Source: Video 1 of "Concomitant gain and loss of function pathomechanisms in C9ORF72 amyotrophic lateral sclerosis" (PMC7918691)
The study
The authors grow spinal motoneurons from human induced pluripotent stem cells of healthy donors and ALS patients in microfluidic chambers. Only axons enter the 900 µm microchannels; cell bodies stay outside. They film organelles in the axons over weeks of culture.

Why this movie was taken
It compares mitochondria in control axons (Ctrl) and axons from a patient line with the C9ORF72 hexanucleotide repeat expansion (C9 ORF); probably lines Ctrl2 and C9-1, as in the matching figure. Mitochondria are stained live with MitoTracker Deep Red FM, shown in false-colour yellow. Eight panels: left column distal (channel exit, far from cell bodies), right column proximal (channel entry, near cell bodies); rows from top: Ctrl day 21, C9 ORF day 21, Ctrl day 80, C9 ORF day 80, counted from seeding into the chambers. Epifluorescence, 100×; the clock runs 0 to 119.4 s, about 0.6 s per frame in this file. Scale bar 10 µm. Red outlines and red text were added by the authors.

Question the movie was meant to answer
How do mitochondria move in each panel, and does this differ with genotype, culture age or position along the axon?

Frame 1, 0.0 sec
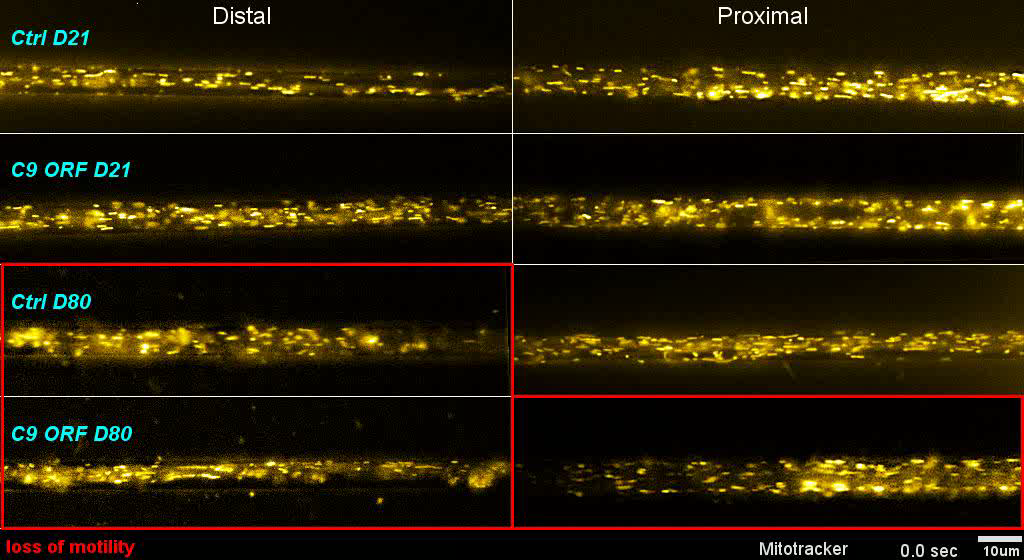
Each channel holds a bundle of motoneuron axons, and MitoTracker picks out their mitochondria. The dye enters according to membrane potential, so labelled organelles were probably energised when stained, though brightness here is not a calibrated measure of potential. Axons depend on mitochondria for local ATP and calcium buffering far from the soma. From other work, kinesin-1, coupled through Miro and TRAK, carries them along microtubules toward the axon tip, while dynein returns them toward the soma [PMC10011603]; many stay docked, and movers typically travel at a few tenths of a micrometre to about 1 µm per second, with pauses. The movie tests whether this traffic depends on the C9ORF72 expansion, culture age or distance from the soma.

At time zero, all eight bundles contain mitochondria, so supply has reached even the distal axons at day 80. Most are short rods, about 2 µm long in every bundle, lying parallel to the axons as expected along microtubule tracks. Control day 80 proximal axons also hold a few curved ones, and C9 day 80 distal axons hold long threads that may be several rods end to end. Both day 80 distal bundles look clumpier, and the C9 one ends in a bulky cluster, perhaps an axonal swelling or simply overlapping axons. A still cannot separate docked from moving mitochondria; the outlined "loss of motility" is the authors' verdict, still to be tested.

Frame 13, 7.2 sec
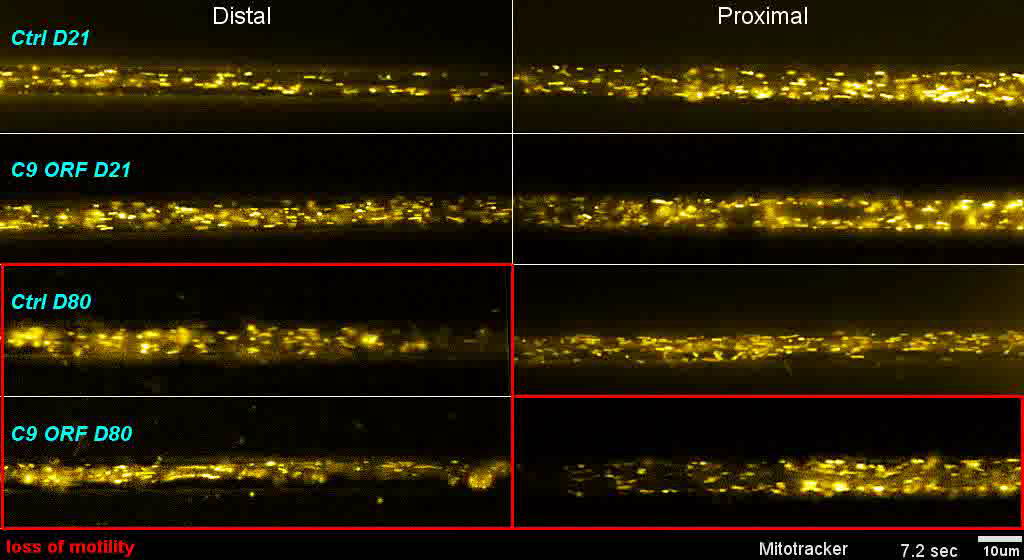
Motors are already carrying a minority of mitochondria along day 21 axons of both genotypes and control day 80 proximal axons, past a docked majority. Direction can be read, because this laboratory's published layout puts the soma beyond the proximal end [PMC6233479], and the out-of-focus glow rising toward that end fits. In C9 day 21 proximal axons, about five rods move outward, away from the soma, so kinesin is probably driving them; in the matching distal bundle about five move back toward the soma, as dynein would. Control day 21 axons carry both directions, with outward runs of 7–9 µm at 1.0–1.3 µm per second. Two rods in control day 80 proximal axons also head outward.

A large stationary pool is normal in mature axons: in other neurons, anchors such as syntaphilin, and calcium-sensitive control of Miro and the motors, hold mitochondria where they are needed. In the outlined bundles, one mitochondrion in control distal axons creeps outward about 4 µm at 0.5 µm per second, while both C9 day 80 bundles show no clear run. Seven seconds cannot separate lost transport from pausing.

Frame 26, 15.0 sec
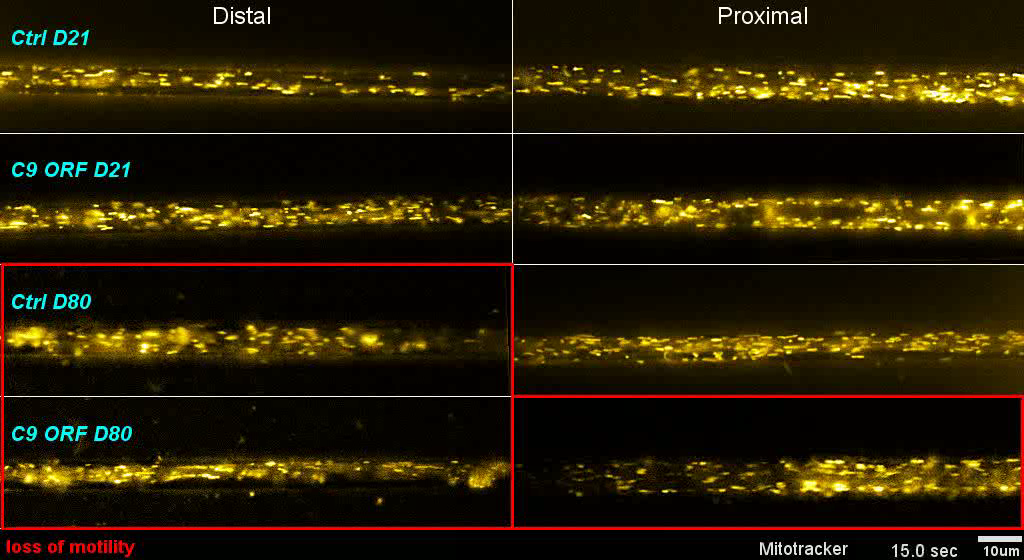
A mobile minority runs in both directions through the docked pool in the bundles not marked for motility loss. In control day 80 proximal axons a rod covers about 10 µm outward at 1.2 µm per second. C9 day 21 distal axons return one toward the soma over about 9 µm at 1.1 µm per second, and their proximal partners send several outward at up to 0.9. Control day 21 proximal axons carry a small, fast mitochondrion somaward at nearly 2 µm per second. Straight, steady runs past rods that do not move are what processive motors on microtubules produce; bundle drift or focus change would shift neighbours together.

Day 21 C9 axons move mitochondria as fast as controls, which argues against the expansion blocking transport outright at that age. The three outlined bundles keep nearly the same pattern, though in C9 day 80 proximal axons one faint spot runs outward at about 0.8 µm per second, so motors there can still work. Immobility in aged control distal axons points to an effect of age and distance too, while the day 80 proximal difference is the one that follows genotype here.

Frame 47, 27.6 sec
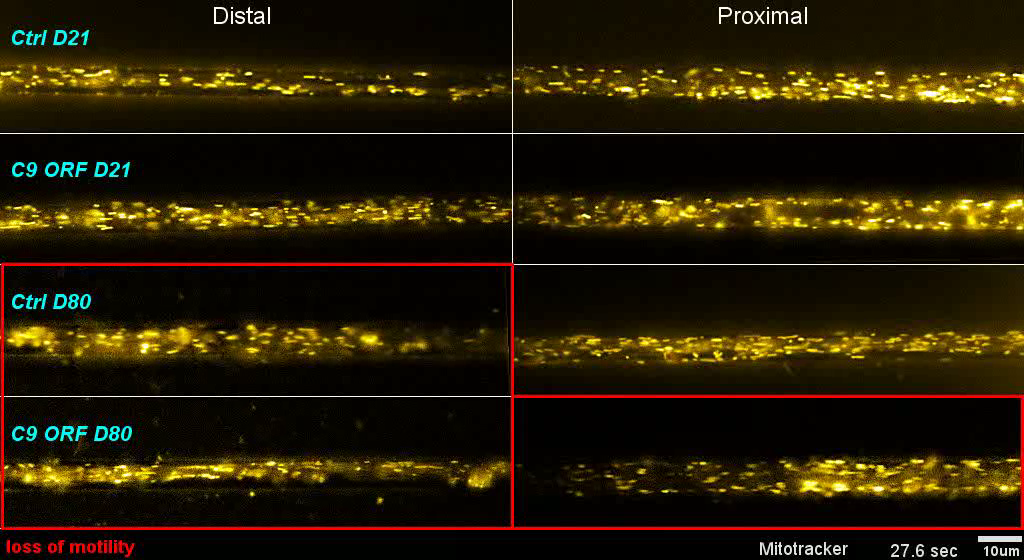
Long-range traffic is now plain in day 21 axons of both genotypes. In control day 21 proximal axons a small mitochondrion crosses about 19 µm toward the soma at 1.5 µm per second, running along the upper edge of the bundle, while a larger rod moves outward more slowly along the lower edge. A control distal one covers 17 µm somaward at 1.8 µm per second. C9 distal axons carry one somaward over 13 µm at 1.0 µm per second, and C9 proximal axons send about seven outward against one returning. Control day 80 proximal axons still move a few in both directions.

The outlined bundles are nearly but not wholly still. One mitochondrion in control day 80 distal axons moves about 6 µm somaward at 0.6 µm per second, and a dim rod in the sparse part of the C9 day 80 proximal bundle sets off outward at 0.35. Aged axons therefore keep some working motors and tracks, but very few mitochondria use them. Stained organelles remain, so transport is failing without an obvious loss of mitochondria. In other work, C9 arginine-rich dipeptides bind motors and microtubules and impede both kinesin-1 and dynein [PMC8034861], but that cannot explain the still control distal axons.

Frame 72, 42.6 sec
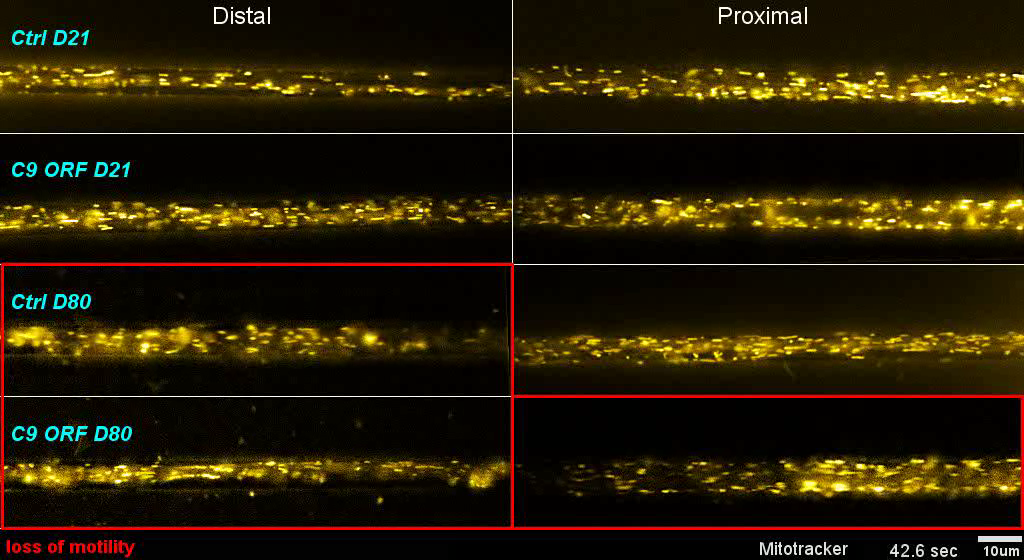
Dynein-type return traffic is easy to see in young C9 distal axons: an unusually long rod, about 4 µm, slides somaward along the lower part of the bundle at roughly half a micrometre per second, passing docked rods and hazy clusters that hold still. It travels intact, as one organelle on one track. C9 proximal axons send about nine mitochondria outward and none clearly back. In control day 21 proximal axons the larger outward-moving rod slows and halts beside docked neighbours while the small fast one continues toward the soma, so halting is decided organelle by organelle. Control day 80 proximal axons still support a 15 µm somaward run at 1.2 µm per second, so age alone has not stopped their motors.

In the outlined bundles, the one dim C9 day 80 proximal mitochondrion moves a further 5 µm outward and then stops. Control day 80 distal axons hold even small isolated rods in place, so trapping inside swellings cannot be the whole explanation; docking or motor failure along the shaft fits better. Steady staining does not exclude low ATP, because this dye can remain bound after mitochondria depolarise.

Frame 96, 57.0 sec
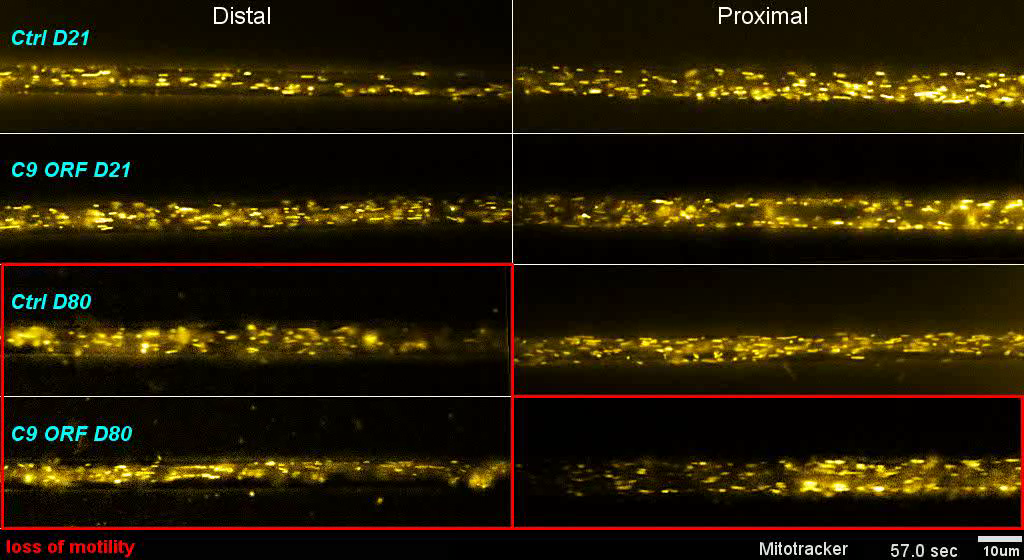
Docked mitochondria dominate every bundle, and a small mobile fraction runs among them in day 21 axons and in control day 80 proximal axons. C9 day 21 proximal axons show the strongest bias: about thirteen mitochondria advance outward, the fastest at 1.2 µm per second, against a single slow one heading somaward. Their distal partners do the reverse, with about ten returning toward the soma, so this C9 line has both kinesin-type and dynein-type movement. In control day 21 proximal axons the larger rod that had halted starts outward again near the end, showing that a stop of some 20 seconds is reversible in a young axon. Control day 80 proximal axons carry one somaward over 11 µm at 0.9 µm per second. A bright rod between the edges of the C9 day 21 proximal bundle and an isolated one at the lower edge of the control day 80 proximal bundle stay exactly in place.

The dim mitochondrion in C9 day 80 proximal axons stays parked, while another creeps. The outlined bundles were almost still in the opening seconds, so progressive light damage during filming is an unlikely cause. Lasting docking and failed motor engagement look alike with this dye.

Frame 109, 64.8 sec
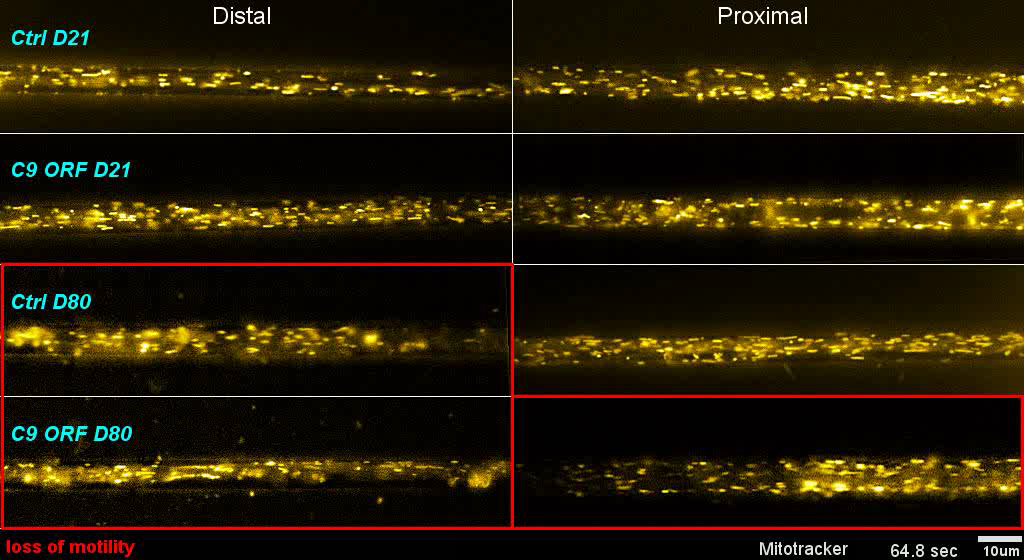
Axonal mitochondria carry on as before over these eight seconds: most stay docked and a few run. C9 day 21 proximal axons still send about nine outward and none clearly back. Their distal axons return about six toward the soma, the fastest near 1 µm per second. In control day 21 proximal axons one covers 11 µm somaward at 1.4 µm per second. In control day 80 proximal axons a rod runs each way through the crowded middle while the curved and isolated ones at the lower edge hold their places. Movers and held rods lie side by side, so docking is probably set mitochondrion by mitochondrion, or axon by axon, rather than by a bundle-wide stop.

The three outlined bundles show no clear run now, and the C9 distal cluster stays put. Transport therefore persists near the soma in aged control axons but almost not at their far end, whereas aged C9 axons are nearly still at both ends. One possible reading is that motility fails first distally and, with the expansion, also reaches proximal axons. Two ages and single bundles cannot establish that order.

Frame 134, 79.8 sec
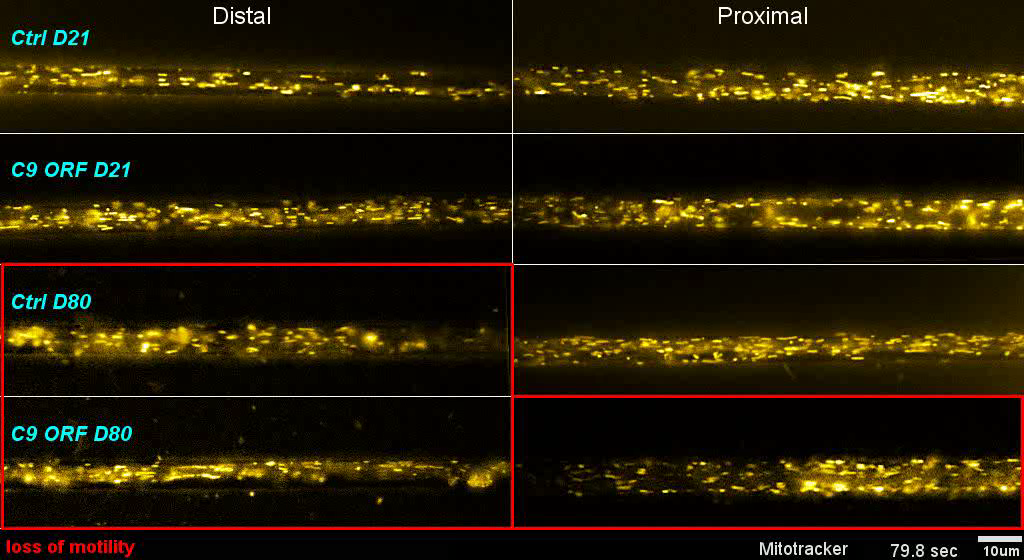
Young axons, and aged control axons near the soma, keep carrying mitochondria past the docked majority. In control day 21 proximal axons one rod moves outward along the upper edge at about half a micrometre per second while a smaller one crosses 17 µm toward the soma at 1.3; the packed row at the lower edge stays together. Distal control axons return one over 18 µm at 1.2 µm per second. In C9 day 21 proximal axons, about twelve move outward, one of them 18 µm at 1.2 µm per second, while both hazy clusters stay put. Control day 80 proximal axons bring new mitochondria outward from the soma side, one running 12 µm at 0.8 µm per second, so resupply of the axon continues there.

The three outlined bundles keep their arrangement over 15 seconds, apart from faint creeping. The C9 day 80 proximal bundle is the most telling: its sparse rods are separate enough that even a dim mover was seen earlier, yet nearly all keep their places. Crowding or blur therefore does not easily explain the stillness.

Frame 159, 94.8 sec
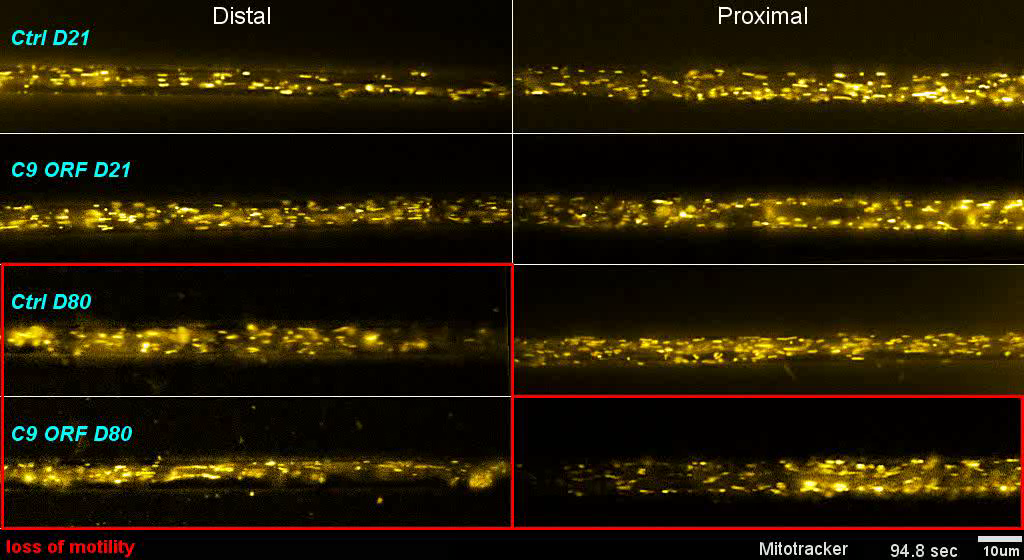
A mitochondrion leaves the neighbourhood of the packed row in control day 21 proximal axons: a small rod runs outward along the lower edge for 15 µm at about 1 µm per second, and the docked row keeps its place and brightness. The row is thus a group of held organelles with traffic passing beside it. Distal control axons return one somaward over 20 µm at 1.4 µm per second. C9 day 21 distal axons now also send one fast outward, about 17 µm at 1.1 µm per second, so kinesin-type movement reaches their far end. In control day 80 proximal axons, rods head outward for up to 12 µm at 0.8 µm per second, while the curved mitochondria and the isolated rod at the lower edge stay put.

In C9 day 80 proximal axons, the dim mitochondrion that had been parked for roughly 35 seconds resumes its outward run at 0.36 µm per second. Its neighbours do not move. Restarting after so long a pause shows that the motor machinery and at least one track there still work, and that starting a run is the rare event. The two day 80 distal bundles show no clear run.

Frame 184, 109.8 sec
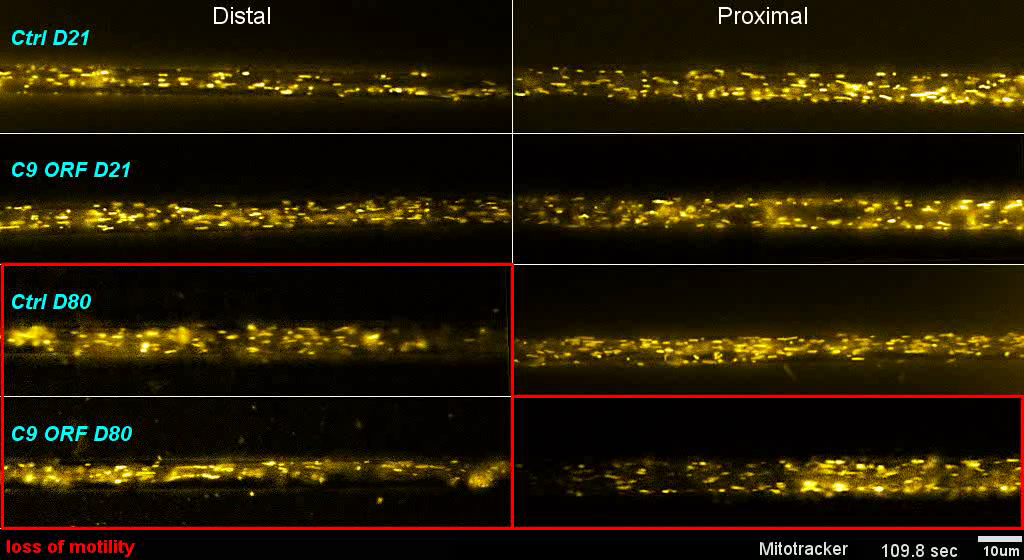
Axonal mitochondria show no new behaviour over these 15 seconds: most stay docked, and a small share runs in day 21 axons of both genotypes and in control day 80 proximal axons. C9 day 21 proximal axons send about eight outward, one at 1.4 µm per second, while a bright rod at the lower edge and the central hazy cluster stay put; one slow rod keeps creeping somaward along the lower edge at about 0.3. In C9 distal axons the fastest traveller heads outward at up to 1.9 µm per second. Control day 21 distal axons return one over 16 µm at 1.1 µm per second. Aged control proximal axons carry about seven outward against two returning, one of them 14 µm at 1.2 µm per second, so they remain good transporters for their age.

In the C9 day 80 proximal bundle, the single dim mitochondrion stops again early in the interval and the rest hold their places. Both day 80 distal bundles hold their pattern. A spot in the clumpy part of the control distal bundle looks brighter, but I see no run leading to it. Sustained transport is all but absent there, with occasional slow movement.

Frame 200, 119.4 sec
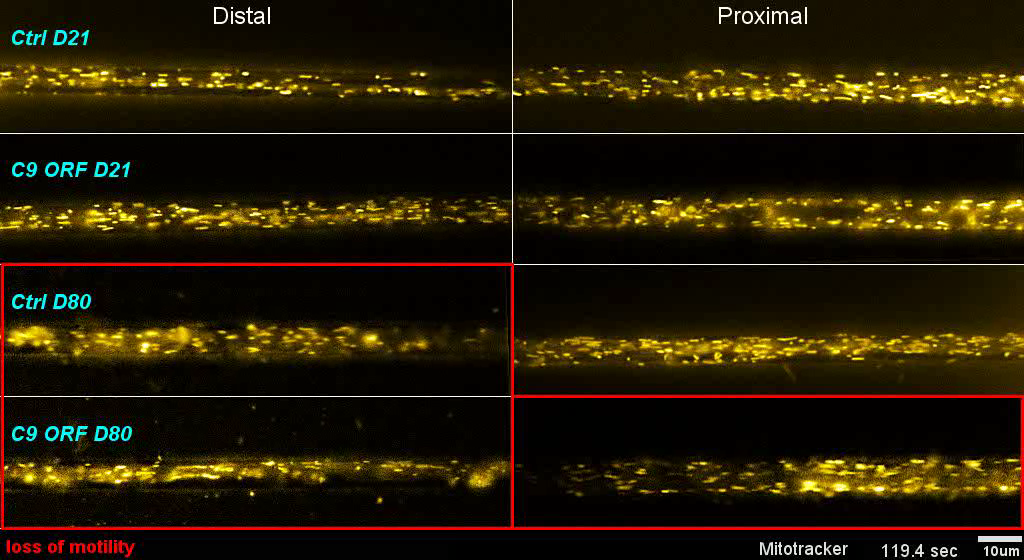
Axonal mitochondria end the recording as they began, mostly docked, with a few still running. Control day 80 proximal axons send one outward over 13 µm at 1.3 µm per second, control day 21 distal axons return one somaward at 0.9, and C9 day 21 axons send rods outward at about 0.6. Transport in these bundles has survived two minutes of imaging. The packed row at the lower edge of the control day 21 proximal bundle stays together, and the isolated rod below the control day 80 proximal bundle has not left its place. The three outlined bundles show no clear run.

Across two minutes, then, the movie supports the authors' outlines: motility is almost lost distally at day 80 in both genotypes, and proximally only in C9 axons, where one mitochondrion made the only substantial stop-and-go journey. Age and distance probably weaken transport by themselves, with the expansion extending the failure toward the soma. Retained staining argues against simple loss of mitochondria, but cannot separate firmer docking from motor, microtubule or energy failure. Directions and speeds can be read, but with one bundle per condition the frequencies and kinesin–dynein balance need many more axons.

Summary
Motoneuron axons rely on local mitochondria for ATP and calcium buffering. From other work, kinesin-1 carries mitochondria outward, dynein returns them, and anchors hold many in place. At 0 s all eight bundles contain stained mitochondria, mostly short rods about 2 µm long. Throughout the 119.4 s most stay docked, but from the first seconds a minority, roughly a tenth or less of the rods, runs in day 21 axons of both genotypes and in control day 80 proximal axons. Runs go both ways, typically at 0.3–1.5 µm per second with pauses, and some cover tens of micrometres past neighbours that never move. The two day 80 distal bundles and the C9 day 80 proximal bundle are nearly still from the start, while the other bundles keep running to the end, so light damage during filming is an unlikely cause. The exceptions are few: two short runs in control distal axons before 27 s, a faint early spot and some slow creep in C9 proximal axons, and one C9 proximal mitochondrion that moves outward at 0.36 µm per second, parks from about 41 to 78 s, and moves again until about 98 s. Motors and tracks are therefore not wholly lost there; starting a run has become rare. Firmer docking, motor failure, microtubule damage or low ATP could each explain this.

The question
The movie answers it for these bundles. Counting run segments of at least 3 µm over the whole movie, control day 21 axons show 40 distally and 69 proximally, C9 day 21 axons 42 and 47, and control day 80 proximal axons 37. Control day 80 distal axons show 2, C9 day 80 distal axons none and C9 day 80 proximal axons 2, both from the same mitochondrion; fainter creeping falls below this count. One organelle can give several segments. Age with distance therefore nearly abolishes motility in both genotypes, and genotype separates only the aged proximal axons. Speed is similar in young control and C9 axons. Reading direction by the laboratory's published layout, soma beyond the proximal end [PMC6233479], control day 21 and C9 day 21 distal segments are mostly somaward, C9 day 21 proximal ones are mostly outward (43 to 4), and control day 80 proximal ones lean outward (23 to 14). Late onset agrees with other C9 motoneurons, where mitochondrial motility was normal at days 25 and 30 and impaired by day 38 [PMC8034861]. One bundle per condition cannot establish a genotype effect.

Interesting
First, young C9 proximal axons send mitochondria almost only outward. This could be an early dynein weakness or a growing axon being stocked, but their distal partners return many, which argues against general dynein failure. The direction count is clear; its meaning is not, since one bundle may be unusual. Compare many channels and score both directions at days 21 to 80.

Second, in the paper's lysosome movie, lysosomes run in day 21 and control day 80 proximal axons and are almost still in the same three day 80 conditions. A shared fault in motors, microtubules or energy would stop both organelles, whereas syntaphilin docking alone would hold only mitochondria. I am moderately confident, because the channels filmed may differ. Image microtubule plus ends and axonal ATP in day 80 axons, and deplete syntaphilin to see whether only mitochondria recover.

Third, both day 80 distal bundles look clumpy, and a bulky C9 cluster persists for the whole recording, its contents shifting slightly without leaving. It may be a swelling that traps organelles, or just crossing axons. The persistence is clear, but its nature is not. Combine a membrane label with tubulin staining or electron microscopy, and check more channels for clusters.

